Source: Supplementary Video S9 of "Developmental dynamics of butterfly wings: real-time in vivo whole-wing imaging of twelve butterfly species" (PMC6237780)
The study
The authors film whole wings in living pupae of twelve butterfly species by time-lapse photography, to compare how wing tissue and colour patterns develop. In many species one forewing is lifted surgically to expose the wing surfaces; pupae with see-through cuticle can be filmed intact.

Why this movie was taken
It covers the large tree nymph, Idea leuconoe (Nymphalidae, Danainae). Its pupae are usually metallic gold, but transparent ones were obtained, so the dorsal side of the forewing is recorded through the cuticle without surgery (one individual). Single view of a whole pupa attached to a twig. There is no stain or fluorescent marker: these are ordinary colour photographs from a digital single-lens reflex camera, so colours are natural. Photographs were taken every 1 min, starting about 4 h after pupation, and compiled into a 29.97 fps movie; the real time per movie frame is not stated. No scale bar or clock is visible in the frames supplied.

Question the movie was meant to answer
Does the forewing seen through the pupal cuticle change in outline or colour during pupal development, and if so when and where?

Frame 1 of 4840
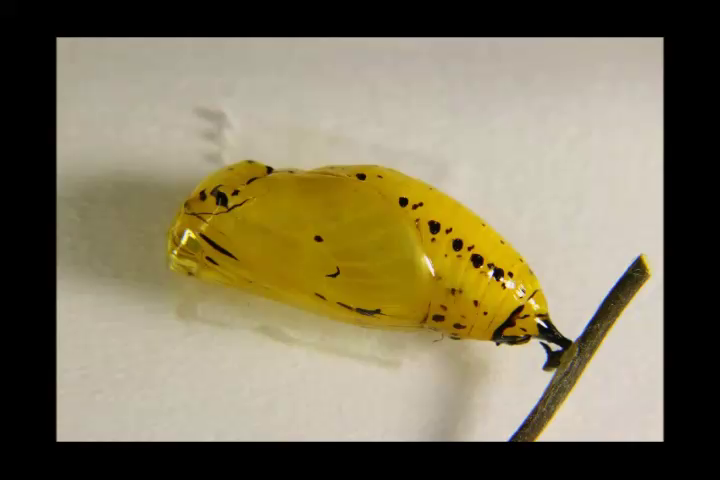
The pupa of *Idea leuconoe* hangs by its melanised cremaster from the twig, with its head at the far end and its forewing folded flat along its side, over the thorax and front abdomen. Beneath the cuticle, the forewing is a thin sac of two epithelial sheets, bathed in haemolymph and supplied by tracheae running in the future veins. From work in other butterflies, single precursor cells in each sheet divide to give a scale cell and a socket cell, the wing edge is remodelled around a bordering lacuna, and the scales fill with pigment only late, with melanin usually last. The wing and abdomen lack the species' usual metallic gold, which in related pupae comes from reflective cuticle layers, so these steps may be followed without surgery. The cuticle over the head still shines like a gold mirror, so the reflector is reduced rather than absent.

At about 4 h after pupation, the wing has no adult pattern. It is a translucent, even yellow, probably from haemolymph and fat body showing through, and pale streaks running toward its outer edge are probably veins or tracheae. The dark spots and dashes on wing case and abdomen appear to be melanised pupal cuticle rather than scale pigment, so they should serve as fixed landmarks against which any change in wing outline or colour can be judged.

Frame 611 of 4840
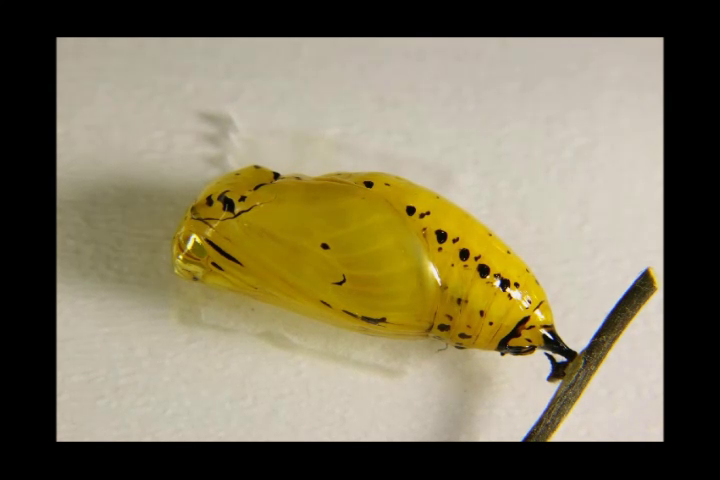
The forewing is still in its unpigmented phase, but its distal half is becoming cloudier. Against the abdomen, which hardly changes, the distal blade brightens gradually by about 13%, while the wing base does not change. This fits epithelium starting to scatter light; in another nymphalid the transparent early wing turns gray-white as its cells line up and scales begin to grow (PMC3931798). Fluid or clearing cuticle above the distal wing could look similar.

The pale streaks fanning toward the outer edge are present throughout and keep their positions, so they are probably the main veins and their tracheae, laid down before filming began. Late in the interval, a faint duller line begins to show between the brightening blade and the outer margin of the wing case.

The small move from amber toward lemon is shared by the wall behind the animal, so it is probably lighting rather than pigment. The dark marks keep their shapes and spacing, supporting their reading as hardened pupal cuticle; pupa and twig moved together, so the animal itself did not visibly flex.

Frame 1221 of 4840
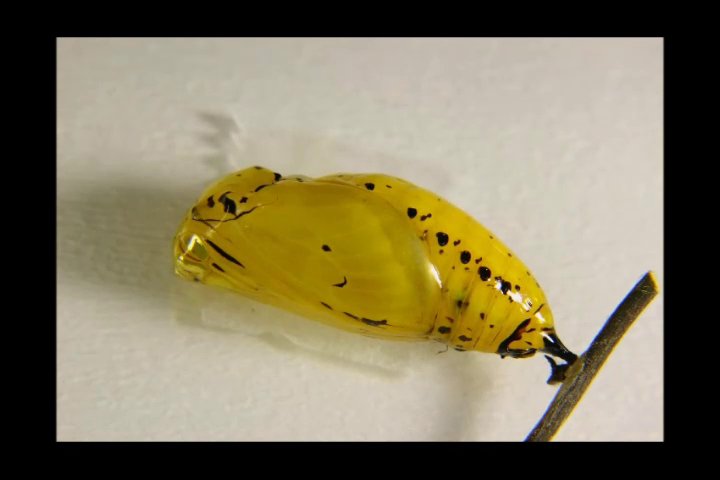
The living forewing edge is now drawing back from the outer margin of its case. A dull strip opens between the bright blade and the margin, and its inner border, scalloped between the veins, moves toward the wing base by roughly 2-5% of the wing's visible length. The movement starts gently and is still under way at the end. In a lycaenid, such peripheral adjustment is a slow shrinkage of first the ventral and then the dorsal epithelium, with pulled-in tissue rather than cell death thought to account for much of it (PMC8320941). Degeneration beyond the bordering lacuna could also move a visible border, and neither cells nor the separate sheets are resolved here.

The distal blade inside the strip stays cloudier than at the start, and the vein streaks across it lose only a little contrast.

Behind the wing, a dark greenish patch around an abdominal spot deepens slowly, so it probably reflects something changing beneath the cuticle, though its identity is open. A bright glint over it comes and goes in step with the room's light, on a cycle of about 450 frames so far. If that is a day, each frame is about 3 min and the edge begins to withdraw near 40 h after pupation. No scale pigment has appeared.

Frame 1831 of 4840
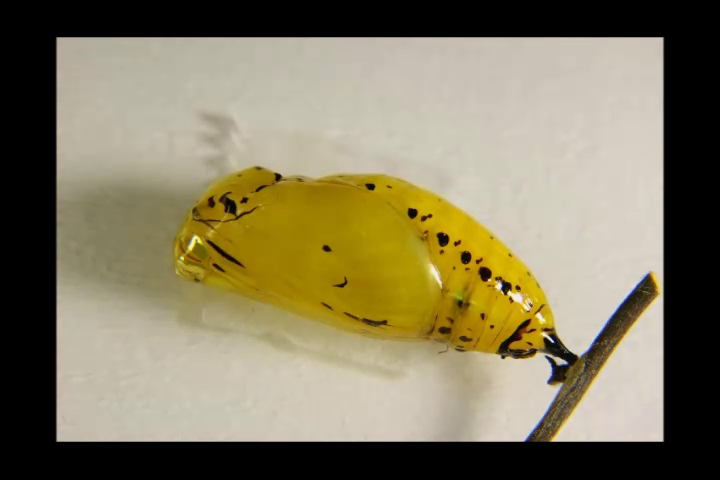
The forewing edge reaches its furthest retreat and then returns to the margin, so the wing blade shrinks and re-expands inside an unchanged case. The scalloped border of the dull strip creeps slightly further inward at first, pauses for several hours, and then sweeps outward about a quarter of the way into the interval. The strip is closed a little past the middle. At about 3 min per frame, the return takes around 7-11 h and ends near 85-90 h after pupation, much faster than the withdrawal before it.

In a lycaenid, the ventral and dorsal sheets shrink, meet at a common edge by 76 h and then expand together (PMC8320941); in another nymphalid, wing area also grows as scales start to lengthen (PMC3931798). The return here argues against the strip being only tissue that died and was cleared, although death at the very rim cannot be excluded and the two sheets are not told apart.

Afterwards the distal streaks are fainter but still in place, and the blade is a nearly even yellow-olive. The dark greenish abdominal patch is now steady; the brightening over it is a glint that follows the daily room light.

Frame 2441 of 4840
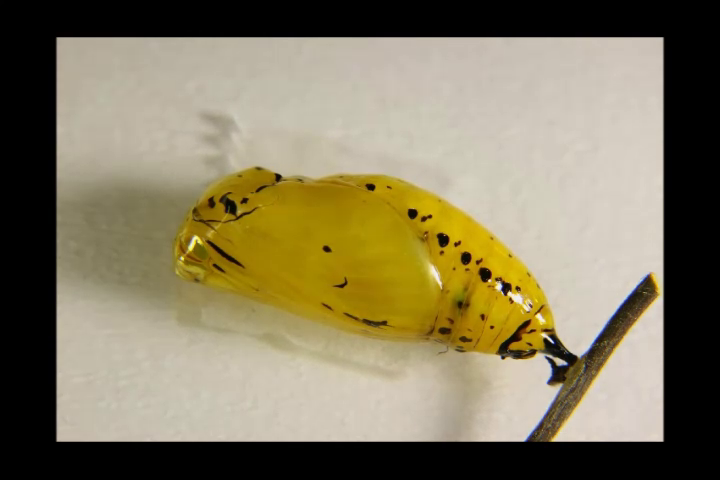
The forewing stays unpigmented, with its edge back at the outer margin and no new retreat visible. The blade is a fairly even yellow-olive for most of the interval, then brightens by a few percent relative to the abdomen toward the end, at the base as well as distally. Faint lengthwise streaks in the distal half persist in fixed positions, so veins or tracheae probably still lie there, only weakly contrasted.

The slow brightening probably means that the wing is scattering more light. In other butterflies, scale cells extend actin-supported projections and lay down cuticle well before making pigment, and the wing passes through a whitish, outwardly quiet stage (PMC8320941). Colourless scales could therefore be growing here without being resolved, although changes in the tissue beneath the wing could also lighten it.

The greenish abdominal patch keeps its place and depth. Its bright glint switches on and off with the daily room light, so it is a reflection from the cuticle and gives no evidence of gut or haemolymph movement.

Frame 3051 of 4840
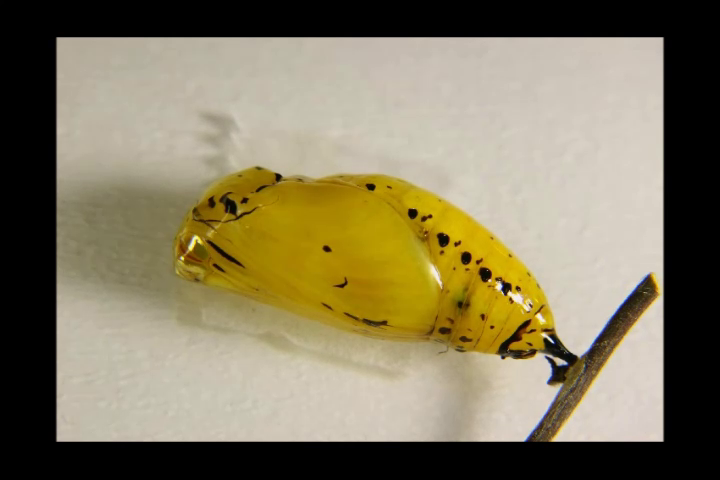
The compound eye is probably starting to make pigment while the forewing remains colourless. At the head, the tissue beside the gold cuticle reddens steadily from about the middle of the interval, and the neighbouring thorax does not change, so gloss or room light is an unlikely cause. In other butterflies the eyes colour before the wings, so this fits early screening pigment, though the ommatidia are not resolved.

The forewing blade becomes slightly paler in the first half, by a few percent relative to the abdomen, and then holds. Colourless scales thickening over the wing could do this. Amber streaks run lengthwise through the distal half around the crescent-shaped cuticular mark. They keep the positions of the earlier darker bands between pale streaks, so they are probably spaces between veins rather than a new pattern, and they do not resemble the dark veins of the adult.

The wing-case outline is unchanged, and the glint over the greenish abdominal patch still follows the daily light.

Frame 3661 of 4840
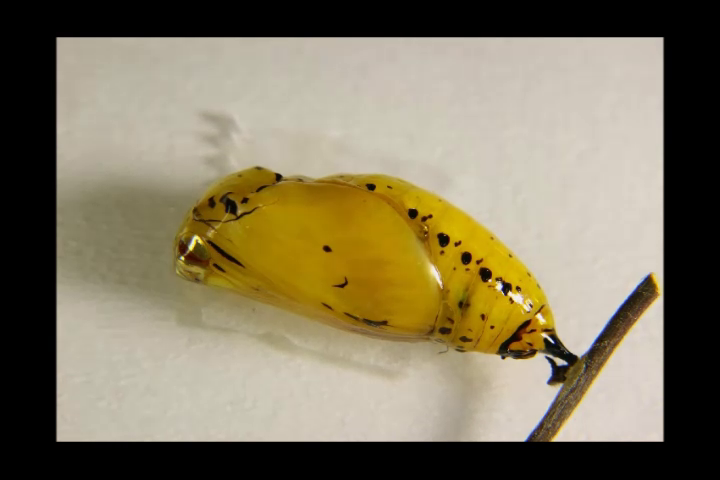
The pupa is entering late development, with the eye leading and the wing beginning to follow. At the head, the reddening continues throughout and speeds up near the middle of the interval, giving a distinct red-brown that turns darker by the end. Because it strengthens in one place while the nearby thorax stays the same, eye pigment is the likely cause. In other butterflies, ommochrome screening pigments build up in the compound eye before the wing scales darken.

The forewing shifts from lemon to a warmer amber, slowly at first and most clearly at the end, and more distally than at the base. A brownish rim appears along its edge against the dorsal abdomen. The abdomen scarcely changes, so the shift probably comes from the wing, perhaps from maturing scales and cuticle. Altered haemolymph or fat body directly beneath could contribute. No black veins or spots of the adult pattern have appeared, so melanin deposition in the scales is not yet evident, and the wing-case outline is unchanged.

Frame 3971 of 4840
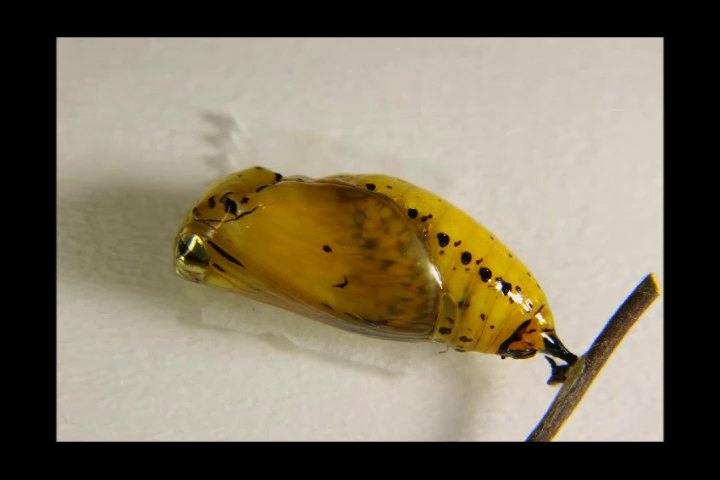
The forewing has now begun laying down its adult pattern, probably as distal scale cells start making melanin. The amber tint deepens slowly and spreads through the distal half while the abdomen stays yellow, which strengthens the case that the change lies in the wing. Faint pale patches then separate near the outer margin, and in the last part of the interval grey-black spots and dashes appear quite abruptly between them, with a dark smudge along the inner margin. The wing base stays largely unmarked.

Unlike the sharp cuticular spots, these marks are new, soft-edged and arranged in rough rows, as in the adult's black spotting. In other butterflies, differently fated scales take up melanin precursors and oxidise them at different times, so the paler patches may be future white scales with yellow tissue showing through.

The eye's red-brown gives way to a blackish tone, probably as screening pigment accumulates, though gloss obscures it. The wing-case outline is unchanged.

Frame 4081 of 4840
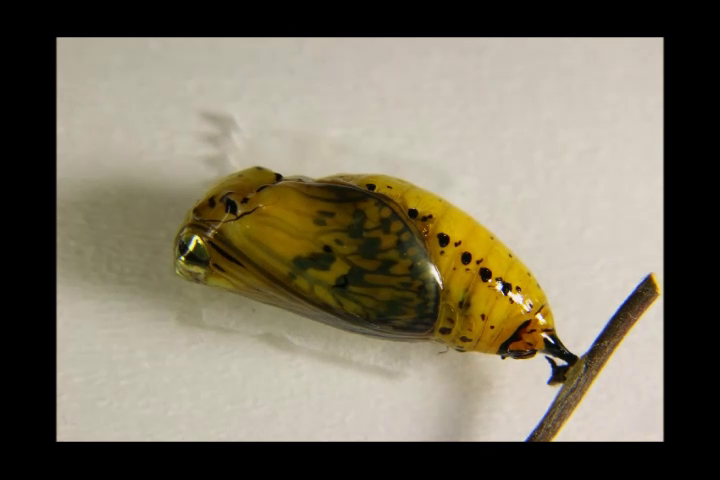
The forewing's scale cells are melanising in a wave that runs from the distal wing toward the base, building the adult black pattern. The spots and dashes near the outer margin darken and firm up first, leaving a row of pale spots along the edge. Around mid-interval, separate patches emerge further in, near the mid-wing cuticular spot, first brownish and then grey-black. Dark lines along the veins and leading edge extend basally last.

Each mark starts as a small centre, then deepens and widens until neighbours join into a network, so the pale windows between distal marks shrink. In another nymphalid, black also begins in patches at the middle of an element and then expands (PMC3931798). The new patches arise separately, so pigment is not flowing across the wing. More likely, scales already committed to black oxidise dopa- or dopamine-derived precursors at different times, central ones first, although black spreading into scales that had looked pale is also possible.

Between the marks, the blade stays yellow and the earlier amber cast lessens. Future white scales could be transmitting the body's yellow here. The abdomen hardly changes and the wing-case outline holds, placing this change in the wing itself.

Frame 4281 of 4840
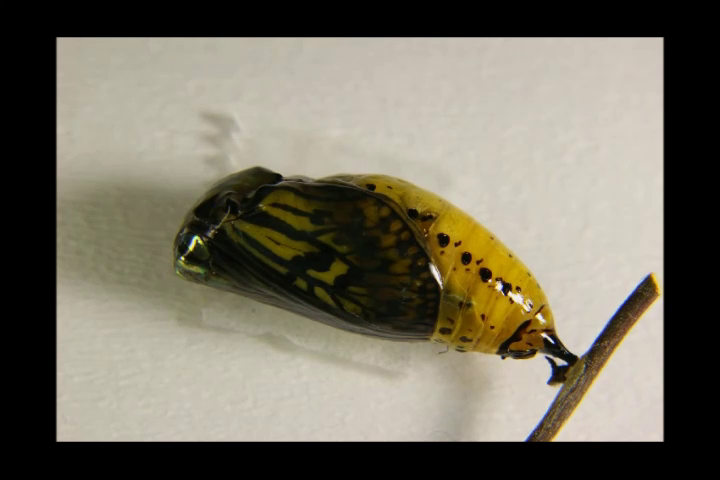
Melanin deposition has now reached the wing base and spread into the body, so the pupa is probably nearing its final pharate-adult stage. In the forewing, dark stripes along the veins lengthen basally first and turn from grey-green to near black, and thin dark streaks then sharpen inside the yellow basal fields. At about 3 min per frame, the dark front has taken roughly 6 h to travel from the outer wing to the base, which supports scales committed to black maturing on a distal-to-basal schedule.

The thorax and head darken steadily through the interval from amber to almost black, as does the ventral strip of appendages. The adult cuticle and scales beneath the pupal shell are probably tanning and melanising, since the old thoracic cuticular spots merge into a dark background. The abdomen stays yellow, dulling only slightly at the end.

The basal windows stay yellow, but the distal ones narrow and dull to brown. Future white scales may therefore still transmit light, with the distal windows probably backed by a darkening ventral wing surface or hindwing; pigment spreading into them is also possible. The wing-case outline is unchanged.

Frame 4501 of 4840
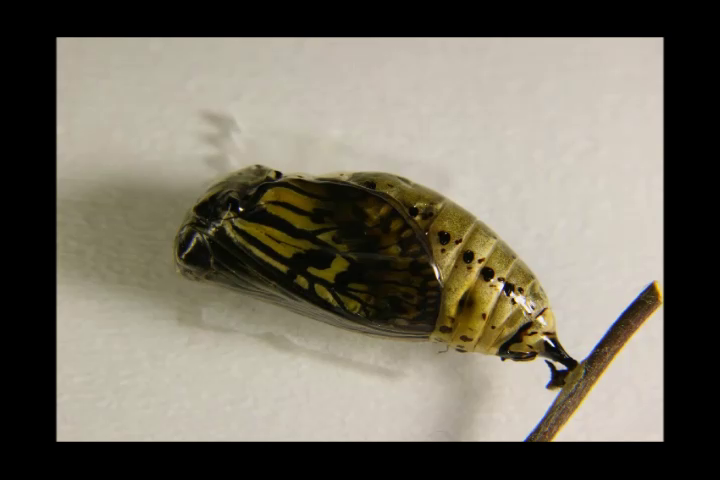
The abdomen has now joined the wing and thorax in late adult maturation, and the pupa is a pharate adult preparing to emerge. Early in the interval, the gold mirror over the head turns iridescent and is lost within about 4 h, leaving clear cuticle over black. Gold in danaine pupae is a multilayer reflection, so the layers have probably been digested, dried or had their spacing changed as moulting fluid works on the shell.

The abdomen's yellow dulls gradually to olive-grey. Its surface turns finely granular, and at the end it becomes paler and more silvery within roughly an hour or two, with light bands marking the segment boundaries. The slow dulling fits adult abdominal scales and cuticle maturing and hiding the yellow tissue. In a moth, full resorption of moulting fluid gives a metallic look to the adult scales for about an hour before emergence (PMC8950211), so the late paling may be the same process, though no air space is resolved here.

White lines emerge on the black head and thorax, probably the adult's pale scale markings. The abdominal patch behind the wing ends darker, perhaps meconium in the gut.

The forewing's black pattern barely changes and its basal windows stay yellow, so visible patterning is nearly complete. The cuticular spots and wing-case outline hold, and the shell has not split.

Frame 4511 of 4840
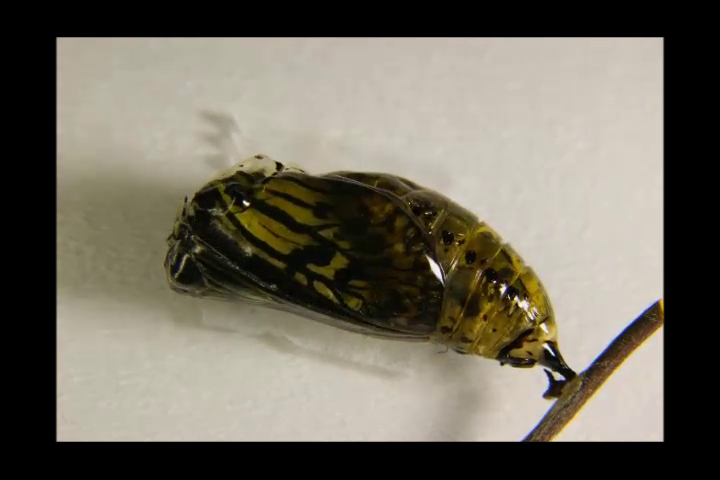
The adult is now starting to emerge: the pupal shell has apparently split around the head and thorax, and the insect is beginning to push out. At about 3 min per frame, this takes no more than about half an hour. The thoracic cuticle stands off the dark body as a clear, spotted plate, and the head and appendages protrude at the front. The spots staying on this plate supports reading them as pupal cuticle. In other butterflies, an eclosion-hormone cascade triggers abdominal contractions that force haemolymph forward, swelling the thorax until the shell breaks along weak seams.

The abdomen changes just as abruptly. Its pale, granular surface gives way to a glassy olive-yellow with uneven dark areas and brighter yellow patches. The adult abdomen has probably shifted inside the shell, with residual fluid wetting the gap, since new pigment would hardly change it this fast. The dark patch behind the wing becomes more diffuse, and no meconium is seen leaving.

The forewing keeps its finished black pattern and remains folded and unexpanded, with its basal windows still yellow. The cremaster still holds the twig, anchoring the shell.

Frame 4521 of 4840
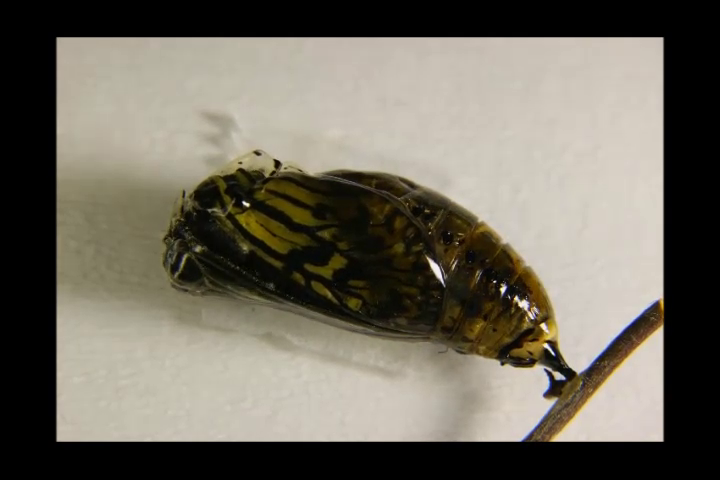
Emergence has advanced only slightly and may be stalling. The clear thoracic plate lifts a little further from the dark body and a flap of shell stands off the head, but the adult stays inside with its forewing folded. At about 3 min per frame, this interval lasts about half an hour. In a moth, emergence itself takes about 3 min (PMC8950211), and in this study's film of a related danaine, *Ideopsis similis*, the adult goes from an intact shell to hanging with spread wings within 16 frames. A pause between bouts of contraction remains possible.

The abdomen turns from patchy olive-yellow to darker brown, mostly in the first half of the interval, and its bright dorsal patches shrink. The shell's dark spots stay in place, so the change lies beneath it. Adult tissue or residual fluid has probably shifted against the shell; leaked haemolymph browning through phenoloxidase is another possibility. No meconium is seen leaving.

The forewing's black pattern is unchanged, with its basal windows still yellow.

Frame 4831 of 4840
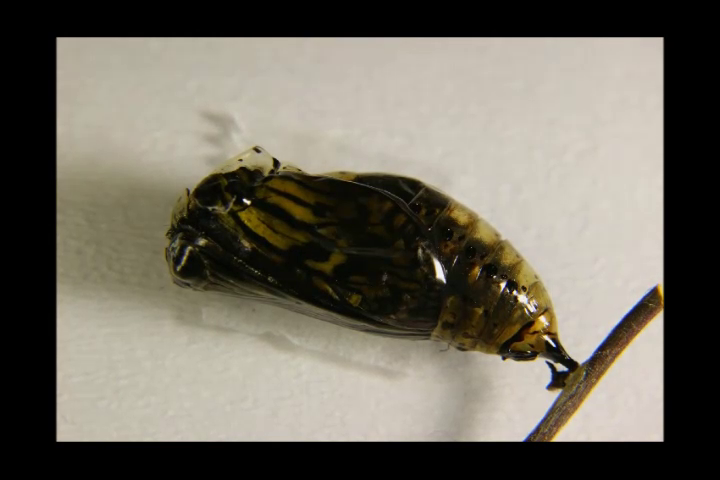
Emergence has probably failed: the adult is still in its split shell, with its forewing folded and unexpanded. At about 3 min per frame, this interval lasts some 15 h, so the pause between bouts of contraction I allowed for is now unlikely. The thoracic plate stays raised but opens no further, and whether the insect is still alive cannot be told.

The abdomen first darkens to nearly black-brown over about 4-5 h. Its dorsal side then clears, starting in the segments nearest the wing and spreading toward the cremaster within about an hour, and stays pale and translucent afterwards. The cuticular spots keep their places, so the adult abdomen has probably shrunk or settled away from the shell as fluid drained or dried; a late contraction or entering air could also explain so quick a change. This reversal weakens my suggestion of browning haemolymph, because melanin would not clear this way.

The forewing's black pattern holds, while its basal windows shift late from yellow to duller ochre, probably through drying or changes in the tissue behind them rather than new patterning.

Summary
A butterfly pupa rebuilds its body beneath a fixed shell. The forewing's two epithelial sheets set their shape and grow scales, and pigment comes last. Room light cycles about every 475 frames; if that is a day, each frame is about 3 min and the movie spans about ten days. The distal wing first turned cloudier (by 611). Its scalloped edge then drew inward from about 700, was furthest in near 1300-1440, and returned to the margin by about 1660. A quiet, unpigmented phase followed, with slight paling after 2300. The eye reddened from about 2700, and the wing warmed to amber by 3661. Grey-black spots appeared near the outer margin shortly before 3971, followed by mid-wing patches (by 4081) and basal vein stripes (by 4281), probably as committed scales melanised at different times. Head and thorax blackened by 4281, the head's gold reflection vanished by about 4360, and the abdomen dulled by 4501. The shell split by 4511, but the adult had not left by 4831, with its wings unexpanded, so emergence probably failed.

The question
The movie answers yes for both, more fully for colour. Forewing colour changes late. It is nearly uniform yellow at 1831, amber by 3661, and gains distal black spots by 3971. The black pattern then extends basally by 4281 and is essentially complete at 4501, with yellow windows remaining at the base. The yellow abdomen at 3971 and 4281 shows that this change belongs to the wing.

The case outline holds against the cuticular spots from 1 to 4501, but a wing edge inside it moves. At the outer margin it retreats by a few percent of wing length, then returns, at roughly 40 to 90 h after pupation. Which epithelial sheet moves, and whether cells also die, is not resolved. One individual cannot show how typical this timing is.

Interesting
First, the black pattern matures distally before basally, over about 6 h, while individual marks start as small centres that deepen, widen and join. Scale fate may be set early and pigment synthesis timed regionally, or black may spread into neighbouring scales. I am confident of the order, less so of the cause. Staged wings could be stained for tyrosine hydroxylase and Dopa decarboxylase, and precursors supplied to unpigmented wings to see which scales can already blacken.

Second, the wing edge withdraws slowly, over a day or more, and returns in about 7-11 h. In a lycaenid, shrinkage and re-expansion of the two epithelia do this (PMC8320941). I am confident of the movement, less so of the mechanism. Membrane-labelled live imaging of both sheets, with actomyosin inhibition and cell-death staining, would separate contraction from tissue loss.

Third, after the shell split, the abdomen darkened, then cleared dorsally from the wing toward the cremaster within about an hour while the adult stayed inside. The body may have shrunk or pulled away as fluid drained or dried, during failed emergence. The clearing is clear, its cause is a guess. Weighing, dissection and varied humidity, with heartbeat recording to determine survival, would test this.

